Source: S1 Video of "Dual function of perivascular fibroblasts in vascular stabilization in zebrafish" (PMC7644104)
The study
The authors use live imaging, cell ablation and mutants in zebrafish embryos to ask where collagen-expressing cells beside small trunk vessels (perivascular fibroblasts) come from and what they do.

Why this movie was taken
To follow labelled cells while intersegmental vessels develop. The embryo is nkx3.1:Gal4; UAS:NTR-mCherry; kdrl:EGFP, with no drug treatment described. Red (mCherry) labels the sclerotome, a compartment of the somite, and cells descended from it, because the protein persists. Green (EGFP) labels endothelium, including intersegmental vessels. Single panel, lateral view of the trunk (somites 12-18 region), confocal z-stacks of an anaesthetised embryo. Filmed from 25 to 49.5 hours post fertilization, one time point about every 8 min (7 min 58 sec); clock in hh:mm from the start of filming. The file has more frames than this interval implies, so rely on the clock. Scale bar 50 µm. Cyan and yellow arrows and arrowheads were added by the authors to mark cells traced retrospectively.

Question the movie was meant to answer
Where are the cells found beside intersegmental vessels at the end located earlier, and how do the traced cells behave over time?

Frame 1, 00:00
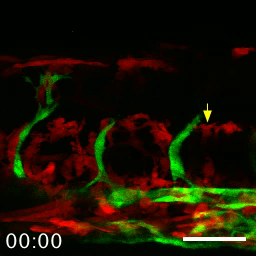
Two mesoderm-derived systems are being built side by side here: intersegmental vessels and the sclerotome lineage. In zebrafish, endothelial sprouts leave the dorsal aorta, climb between somites past the notochord and neural tube, then branch and join as the dorsal longitudinal vessel. Sclerotome cells meanwhile leave the somite and migrate around the notochord, giving rise to several fibroblast types (PMC12425304). Because mCherry persists, it reports sclerotome origin rather than current nkx3.1 activity or fibroblast identity. The movie asks which of these cells later sit beside the vessels, and what they do before that.

At 25 hpf the sprouts are at different stages. The most advanced kdrl:EGFP sprout has reached the dorsal trunk and spreads side processes there. Its two neighbours have thick columns ending about midway up, but the one beside the traced cell already sends a very dim thread beyond its column. The middle sprout lags behind both, so a simple head-to-tail gradient does not account for the order. Sclerotome-derived cells already form an irregular meshwork between and against the sprouts, probably around the notochord, with elongated labelled cells along the dorsal margin and others among the axial vessels. The traced cell (arrow) lies near the top of its sprout's bright column, in a strip of labelled cells. Being close does not yet make it perivascular, and overlapping signals in a projection need not mean contact. Nor can one frame show migration or lumen flow.

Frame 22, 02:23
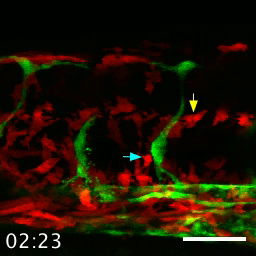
The endothelium is moving from climbing to joining, while sclerotome-derived cells largely keep their places beside it. The sprout near the traced cells reaches the dorsal trunk early: its dim kdrl:EGFP thread carries a tip there by about 00:31, and this tip then brightens, spreads side processes and stays joined to the thicker shaft by a thin neck. That fits a tip cell body moving ahead of its stalk. The most advanced sprout has lengthened its own dorsal arms, an early step toward the longitudinal vessel.

The first traced cell still lies beside the upper end of the thick shaft, in the same strip of labelled cells, and has become more compact. The second (cyan arrow) is faint and thin above the ventral cluster at first, then becomes compact and bright next to the lower shaft by 01:59, perhaps moving up from that cluster or rounding.

The middle sprout gains no height, and kdrl:EGFP breaks into specks around its base and adjacent axial endothelium from about 01:35. Local endothelial damage or death is likely, but no death marker tests this.

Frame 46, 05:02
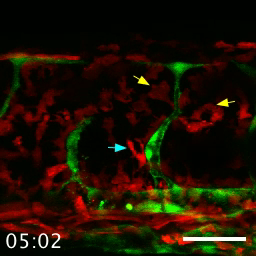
The leading vessel, the sprout beside the traced cells, is becoming a tube while the sclerotome-derived cells next to it become motile. Between 04:06 and 04:30 its solid shaft hollows: kdrl:EGFP thins to bright walls with thicker bulges, probably cell bodies, and by 05:02 the dark interior reaches the base. This is best read as a lumen opening. In other zebrafish work, blood pressure from the aorta helps inflate such vessels, but flow is not shown here.

The traced cell beside the upper shaft is followed as two from 02:39, suggesting division, though the split itself is not clear. One presumed daughter passes to the other side of the shaft and climbs dorsally, spreading broadly by 05:02; its sibling stays on the original side and stretches into a loop. The cyan-marked cell keeps its body against the lower shaft but, by 03:26, extends forked processes away from it.

The middle sprout remains stalled, and its basal specks give way to fewer, rounder bodies, strengthening the case for endothelial death.

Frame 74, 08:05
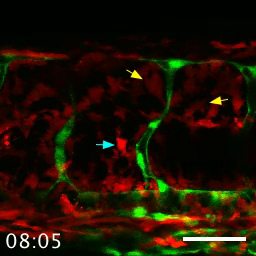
The leading vessel is being wired into a network, and its upper lumen opens only temporarily. Its dorsal arm reaches the next sprout, now with a continuous kdrl:EGFP line between them, the start of the dorsal longitudinal vessel. On the other side, a gap remains where the middle sprout is missing. The lower shaft stays hollow. The thin upper shaft widens into paired walls from about 05:26, and dark space spreads into the dorsal junction by 06:14. Both then vary and look narrow or filled again by 08:05. In other zebrafish vessels, early lumens also form and collapse repeatedly when flow is erratic (PMC4610218).

The cyan-marked cell leaves the vessel: its bulk shifts into the process pointing away, forming a compact body about 10 µm from the shaft by 08:05. This fits a cell body following its leading process, so early contact does not guarantee perivascular fate. The yellow-marked cells stay near the upper shaft, one elongating along it.

The middle sprout is not permanently stalled: from about 06:22 it sends a thin process dorsally. The specks at its base mostly disappear, probably cleared debris, though no clearing cell is identified.

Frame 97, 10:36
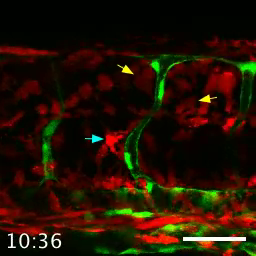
The leading vessel's lumen shrinks, then expands in separate stretches. Its upper shaft is a thin solid strand and its lower tube slims until about 09:09. From 09:25 the lower tube widens, clearest by 10:13, and its bulky endothelial bodies flatten into or slide along the wall. From 09:41 the dorsal junction and upper shaft again show paired kdrl:EGFP walls around dark space, persisting through 10:36. A narrow neck still separates the two hollow parts, so continuity, and therefore through-flow, is not shown.

The cyan-marked cell stops moving away. Its body stays roughly 10 µm from the shaft, but by 09:25 it sends branched processes, some back toward the vessel. It may be probing its surroundings rather than leaving for good, though vessel-derived attraction is untested. The yellow-marked cells barely shift.

The middle sprout extends its thin process nearly to the dorsal margin while one basal leg shortens away from the axial endothelium. Its other leg stays continuous with a dim, probably deeper kdrl:EGFP patch, so the sprout cannot be called disconnected from the aorta. It still shows no lumen along its length.

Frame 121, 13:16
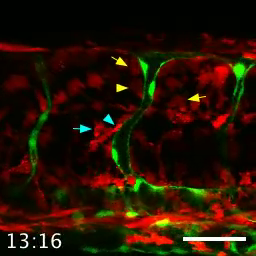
Sclerotome-derived cells beside the leading vessel are multiplying, and one division returns a cell to the vessel wall. The cyan-marked cell withdraws its processes and rounds up by 12:04, as cells do for mitosis; from 12:12 two cells are followed, though the cleft between them is not sharply resolved. One daughter (arrowhead) stretches into a spindle whose tip meets the lower shaft by about 12:36, while its sibling stays away. This may be how a wandering precursor supplies a perivascular cell, but lasting attachment is not yet shown. On the upper shaft, the broad, faint yellow-marked cell rounds up and brightens at 12:36, becomes two compact bodies at 12:52, and these dim and spread again by 13:16: a clear division with rapid re-flattening. Its presumed sibling across the vessel does not divide.

The leading vessel's narrow neck widens into paired kdrl:EGFP walls, so its two hollow stretches now look continuous, though flow remains untested. The middle sprout's dorsal process thickens and its shaft becomes slender, tapering at the base into a single thin leg that still fades into the dim axial patch.

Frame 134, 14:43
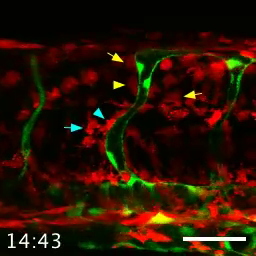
The cyan-marked daughter consolidates its place on the leading vessel. From 13:16 it draws its spindle in toward the lower shaft, and by 14:43 it lies as a compact, irregular body against the bend, while its sibling stays apart and becomes lobed. Holding the wall for about two hours makes a perivascular fate more likely, but mCherry cannot say whether the cell has differentiated. The yellow-marked cells barely shift.

The neighbouring vessel remodels faster. At first its upper shaft shows paired walls; then its bright endothelial mass fills the shaft below the dorsal junction at 13:40, lies along one wall by 13:55, with a bridge across the shaft at 14:19, gathers dorsally by 14:27 and caps the junction by 14:43, leaving paired kdrl:EGFP walls around wider dark space below. This is probably endothelial cells rearranging around an opening lumen; temporary lumen collapse or rounding for division could also contribute, and no daughters are distinguishable.

The middle sprout's bulges even out into a slender column with no visible lumen. Its basal leg still fades into the dim axial patch, so its connection remains uncertain rather than lost.

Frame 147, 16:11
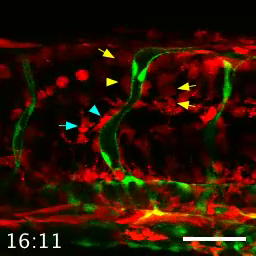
Sclerotome-derived cells keep dividing around the leading vessel, and the yellow-marked cell across from its sisters now takes its turn. It rounds and brightens from 14:59 to 15:07; by 15:31 two dimmer cells are followed, one lower in the meshwork. So this branch divides too, over two hours after its presumed sibling, suggesting no shared division clock. The cyan-marked daughter elongates along the vessel wall, strengthening the case for stable attachment, while its sibling extends a curved process away.

The neighbouring vessel's opening was not lasting: by 15:31 kdrl:EGFP fills its upper shaft again, and it remains a narrow column with only a small pocket beside it late on. Lumen collapse or endothelial cells moving back down could explain this; unstable blood pressure is a guess.

The middle sprout hollows abruptly: solid at 14:59, it shows paired kdrl:EGFP walls along both its dorsal and lower stretches at 15:07. Opening along most of its height within one time point suggests fluid entering under pressure, probably through its dim basal leg or an unseen dorsal link. Hollowing by its own cells remains possible, and neither route is shown to carry flow.

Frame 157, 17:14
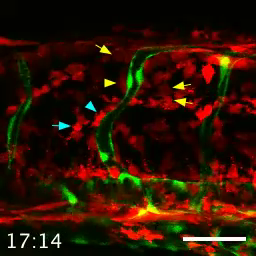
Sclerotome-derived cells divide again, now among unmarked neighbours between the middle sprout and the leading vessel. Two rounded cells that were bright at 16:11 each become a pair by 16:27, and the products dim and flatten by 16:42. Dividing almost together, they may be recent sisters or share a local cue, unlike the staggered yellow-marked cells. The cyan-marked daughter holds the wall of the leading vessel, while its sibling withdraws its curved process, leaving specks. The yellow-marked cells barely shift.

The neighbouring vessel's upper shaft reopens: the kdrl:EGFP filling recedes toward the dorsal junction, leaving paired walls by 16:58. Its opening therefore looks reversible rather than failed, and endothelial cells moving along the wall could clear or block it. The leading vessel's endothelial bulges also shift, with the upper pair aligning and the basal one becoming compact.

The middle sprout keeps its lower paired walls, while its dorsal stretch narrows at 16:35 and reopens by 17:06. Midway between it and the leading vessel, an axial endothelial cell brightens and elongates, and a very dim process about 14 µm long rises above the axial vessels from it by 17:06. This is probably an early venous sprout; in zebrafish, secondary sprouts leave the cardinal vein from about 30-32 hpf (PMC6737902).

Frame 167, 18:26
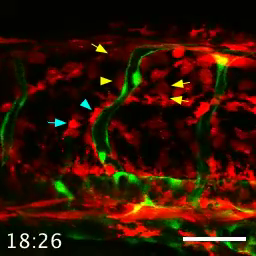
Sclerotome-derived cells continue to divide, now beside the neighbouring vessel. An unmarked cell next to its upper shaft rounds up by 17:30, splits into two stacked bodies by 17:38, and both products dim and re-flatten by 18:02. Another labelled cell under the dorsal longitudinal vessel is round and bright by 18:10, possibly entering mitosis, but has not split. The yellow-marked cells hold their positions. The cyan-marked daughter still lies along the bend of the leading vessel, nearly six hours after meeting its wall, which favours stable association; its sibling remains apart. An unmarked cell at the base of this vessel also sends a process up the outside of the lower wall, a continuous strand by 18:26, so wall coverage can also come from below.

Within the leading vessel, the paired upper bulges separate again: one thins and stretches down its wall while the other stays compact. Endothelial cell bodies are therefore still rearranging around an open lumen.

The axial endothelial cell shifts its bulk to its dorsal end, leaving a thin ventral tail, while its dim process climbs to about 20 µm above the axial vessels. This strengthens the case for a dorsally directed sprout, probably venous, running between the middle and leading vessels without reaching either.

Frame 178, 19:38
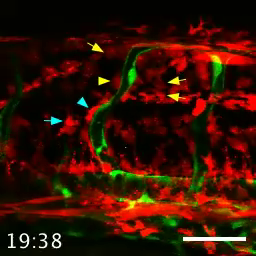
Endothelial cells in the leading vessel keep rearranging while its lumen stays open. The upper bulge that had stretched along its wall disappears from there as kdrl:EGFP thickens at the bend, probably a cell body sliding toward the base, while its partner stays put. At the lower shaft, the compact endothelial body loosens from 19:06 and by 19:38 is a forked shape reaching the opposite wall. Where this vessel meets the axial endothelium, rounded bulges flatten into a longer strip. The cyan-marked daughter still holds the bend, and its sibling remains apart; the basal cell's strand still covers the lower wall.

The dim sprout between the middle and leading vessels peaks here. It reaches about 25 µm above the axial vessels by 19:14 while the axial cell below it shortens, then starts to draw back by 19:38. It meets neither vessel, so it may be probing. Secondary sprouts can join an intersegmental vessel or settle at the horizontal myoseptum as lymphatic precursors (PMC6737902); this one does neither here.

The round sclerotome-derived cell under the dorsal longitudinal vessel dims and becomes irregular after 18:34; division is likely, but no pair is clear. Another beside the neighbouring vessel becomes a smooth oval by 19:22 and lengthens again by 19:38.

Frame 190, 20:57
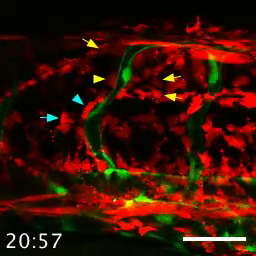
Endothelial cells are moving down inside two established vessels. In the leading vessel, the forked body at the lower shaft descends from 20:17, and by 20:57 it is a slender strip along the base, meeting the axial endothelium. There the long kdrl:EGFP strip contracts into compact lobes. In other zebrafish vessels, most endothelial cells polarise against flow (PMC6737902); neither flow nor vessel identity is shown here. The neighbouring vessel's dorsal body also slides ventrally, becoming a rounded mass across the shaft by 20:41, then stretching along it by 20:57. This favours cell movement as the cause of its intermittent filling.

The sclerotome-derived cell beside that vessel keeps an elongated shape without splitting, so its brief rounding was not a division. Another, under the dorsal longitudinal vessel, is round by 19:46 and becomes irregular after 20:09; division is possible but unresolved. The cyan-marked daughter still holds the bend, now over eight hours after contact.

The dim sprout retracts: its process shortens from about 23 µm at 19:38 to about 8 µm at 20:57, while the axial cell that bore it flattens ventrally. The leading vessel keeps its brightness meanwhile, so this is unlikely to be fading alone, though movement out of the imaged depth is possible.

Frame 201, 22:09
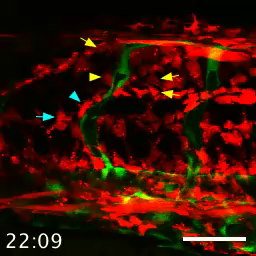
An endothelial cell divides inside the leading vessel. Its compact upper bulge swells and rounds across the shaft by 21:29, appears as two stacked bodies with a dark cleft at 21:37, and both stretch and dim by 21:45. By 22:09 kdrl:EGFP fills the shaft above a small dark pocket, with a compact body along the wall below it, probably the two daughters' territories. In zebrafish, division in single-cell tubes can collapse the lumen, whereas multicellular tubes keep it open (PMC4610218), so the filled stretch may be a local closure caused by mitosis. At the base, the endothelial strip thickens and forks into the axial endothelium.

In the neighbouring vessel, the kdrl:EGFP-rich mass reaches the lower end of the upper shaft at 21:05, then dims and shifts back; by 22:09 the signal is mostly dorsal, with paired walls around dark space below it. Back-and-forth movement explains its intermittent filling better than steady migration against flow.

The cyan-marked daughter still holds the bend, now over nine hours after contact, while its sibling extends a ventral process. The yellow-marked cells barely shift. The dim sprout's process is reduced to a stub by about 21:29. The middle sprout has almost left the field, so its axial link can no longer be judged.

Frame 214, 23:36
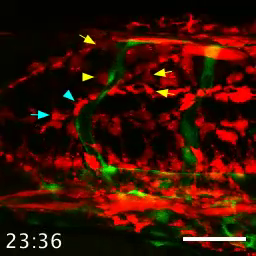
Open space in both established vessels changes place as endothelial cells rearrange. In the leading vessel, the small pocket below the dorsal shaft enlarges and keeps thin walls through about 23:06; then a kdrl:EGFP-rich bulge grows on one wall and narrows it by 23:36. The shaft above stays dim and filled, the lower tube stays hollow but slightly slimmer, and the forked base contracts into a compact body at the axial endothelium. In the neighbouring vessel, dark space extends dorsally at 22:25, then shrinks, while a rounded mass fills the formerly paired walls at the base by 23:05. Cell bodies could be plugging the lumen, but reduced blood pressure after almost a day of anaesthesia is another guess; strong anaesthetic doses slow flow in zebrafish (PMC6737902).

The cyan-marked daughter has kept the bend for about eleven hours, and one yellow-marked cell lies against the upper shaft. Their relatives remain away from the wall, so sharing a precursor does not fix a perivascular position. At the leading vessel's base, the cell that had a process along the lower wall loses this strand from 23:13 and is a smooth rounded body by 23:28, then begins to lengthen by 23:36. This may be mitotic rounding, but no split is visible yet.

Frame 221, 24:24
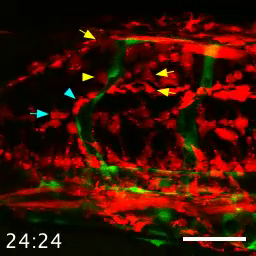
Sclerotome-derived cells hold their positions against the leading vessel, and one restores its hold on the lower wall. The cell at the base that had pulled in its process and rounded lengthens again from 23:44, and by 24:08 a labelled strand runs up the same wall it covered before. By the end this strand is set off from the rounded body by a narrowing, so the cell may have divided, but no clean split is seen. The cyan-marked daughter still holds the bend, nearly twelve hours after contact, with its sibling apart. The yellow-marked cells barely shift. In this embryo, then, the traced cells beside the vessel come from sclerotome-derived cells that were already near the sprout and had divided. mCherry alone cannot show that they are mature perivascular fibroblasts.

In the leading vessel's upper shaft, the endothelial bulge slides dorsally to cap the shaft, and dark space bordered by thin walls reappears below it. In the neighbouring vessel, the rounded endothelial mass at the base loses its lower part between 23:52 and 24:08. kdrl:EGFP remains just above, with darker space bordered by walls below, so the cell probably flattened or slid dorsally. Reopening in both vessels favours movable cell bodies as the plugs over falling blood pressure, though flow remains untested.

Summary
Endothelial sprouts build trunk vessels while sclerotome-derived cells move and divide beside them, and a few settle on the vessel wall. The main vessel, called "leading", is the sprout beside the first traced cell. Its dim tip reached the dorsal trunk by 00:31; it hollowed at 04:06–05:02 and linked to its neighbour by 08:05. Its lumen narrowed until about 09:09, and its hollow stretches looked continuous by 13:16. Its endothelial cells kept rearranging, and one divided inside the vessel at 21:37. The middle sprout fragmented at its base and kept only a dim basal leg, yet grew dorsally and hollowed abruptly at 15:07. Between these vessels a dim, probably venous sprout rose about 25 µm by 19:14 and then retracted.

The traced sclerotome cells spread, probed and divided. The first yellow-marked division, by 02:39, is inferred; its two branches divided later, around 12:52 and 15:31. The cyan-marked cell withdrew from the shaft, rounded up by 12:04 and was followed as two from 12:12. One daughter met the wall by 12:36 and stayed for nearly twelve hours; its sibling remained apart. An untraced cell at the vessel base also covered the lower wall with a process from about 18:26, pulled it in near 23:28 and restored it. Vessel maturation and sclerotome-cell recruitment thus overlap, but neither blood flow nor fibroblast differentiation was measured.

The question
The movie answers partly. Traced cells beside the vessel at the end come from nearby sclerotome-derived cells: the yellow-marked lineage starts in the strip by the sprout's thick column (00:00), the cyan-marked one is recognisable near the lower shaft by 01:59. Each passes through division and shape change, and yields cells on and off the vessel. Frames 10:36 (cyan precursor away), 16:11 (daughter on the wall) and 24:24 (final positions) show this best; the yellow-marked cell's contact with the upper shaft is less certain in projection. With few traced cells in one embryo, other sources remain possible, and the basal cell's origin was not traced. Filming starts after the sclerotome formed, and mCherry cannot prove fibroblast identity.

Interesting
1. The middle sprout goes from solid to paired walls along most of its height within one time point (14:59–15:07). Pressure arriving through its dim basal leg or a hidden dorsal link would fit; hollowing by its own cells is possible. The speed is certain, the cause is not. Test with microangiography, a junction marker and laser cutting of the basal leg.

2. Bulky endothelial cell bodies shift back and forth in connected vessels, and the lumen seems to fill and reopen (neighbouring vessel, 13:40–17:14 and 20:41–24:08; leading vessel after its 21:37 division). They could temporarily block flow or even out cell numbers. In zebrafish, mitosis can collapse the lumen of single-cell tubes but not multicellular ones (PMC4610218). Movement is fairly certain, blockage is not. Test with endothelial nuclear and junction markers plus labelled blood cells, with and without heartbeat.

3. The cyan-marked siblings keep different positions after division. Contact with the wall might sustain perivascular fate, or the daughters might differ from birth. The different positions are clear, their cause unknown. Test by tracing many photoconverted precursors with a collagen reporter, and by ablating the vessel or the wall-bound daughter to see whether its sibling replaces it.

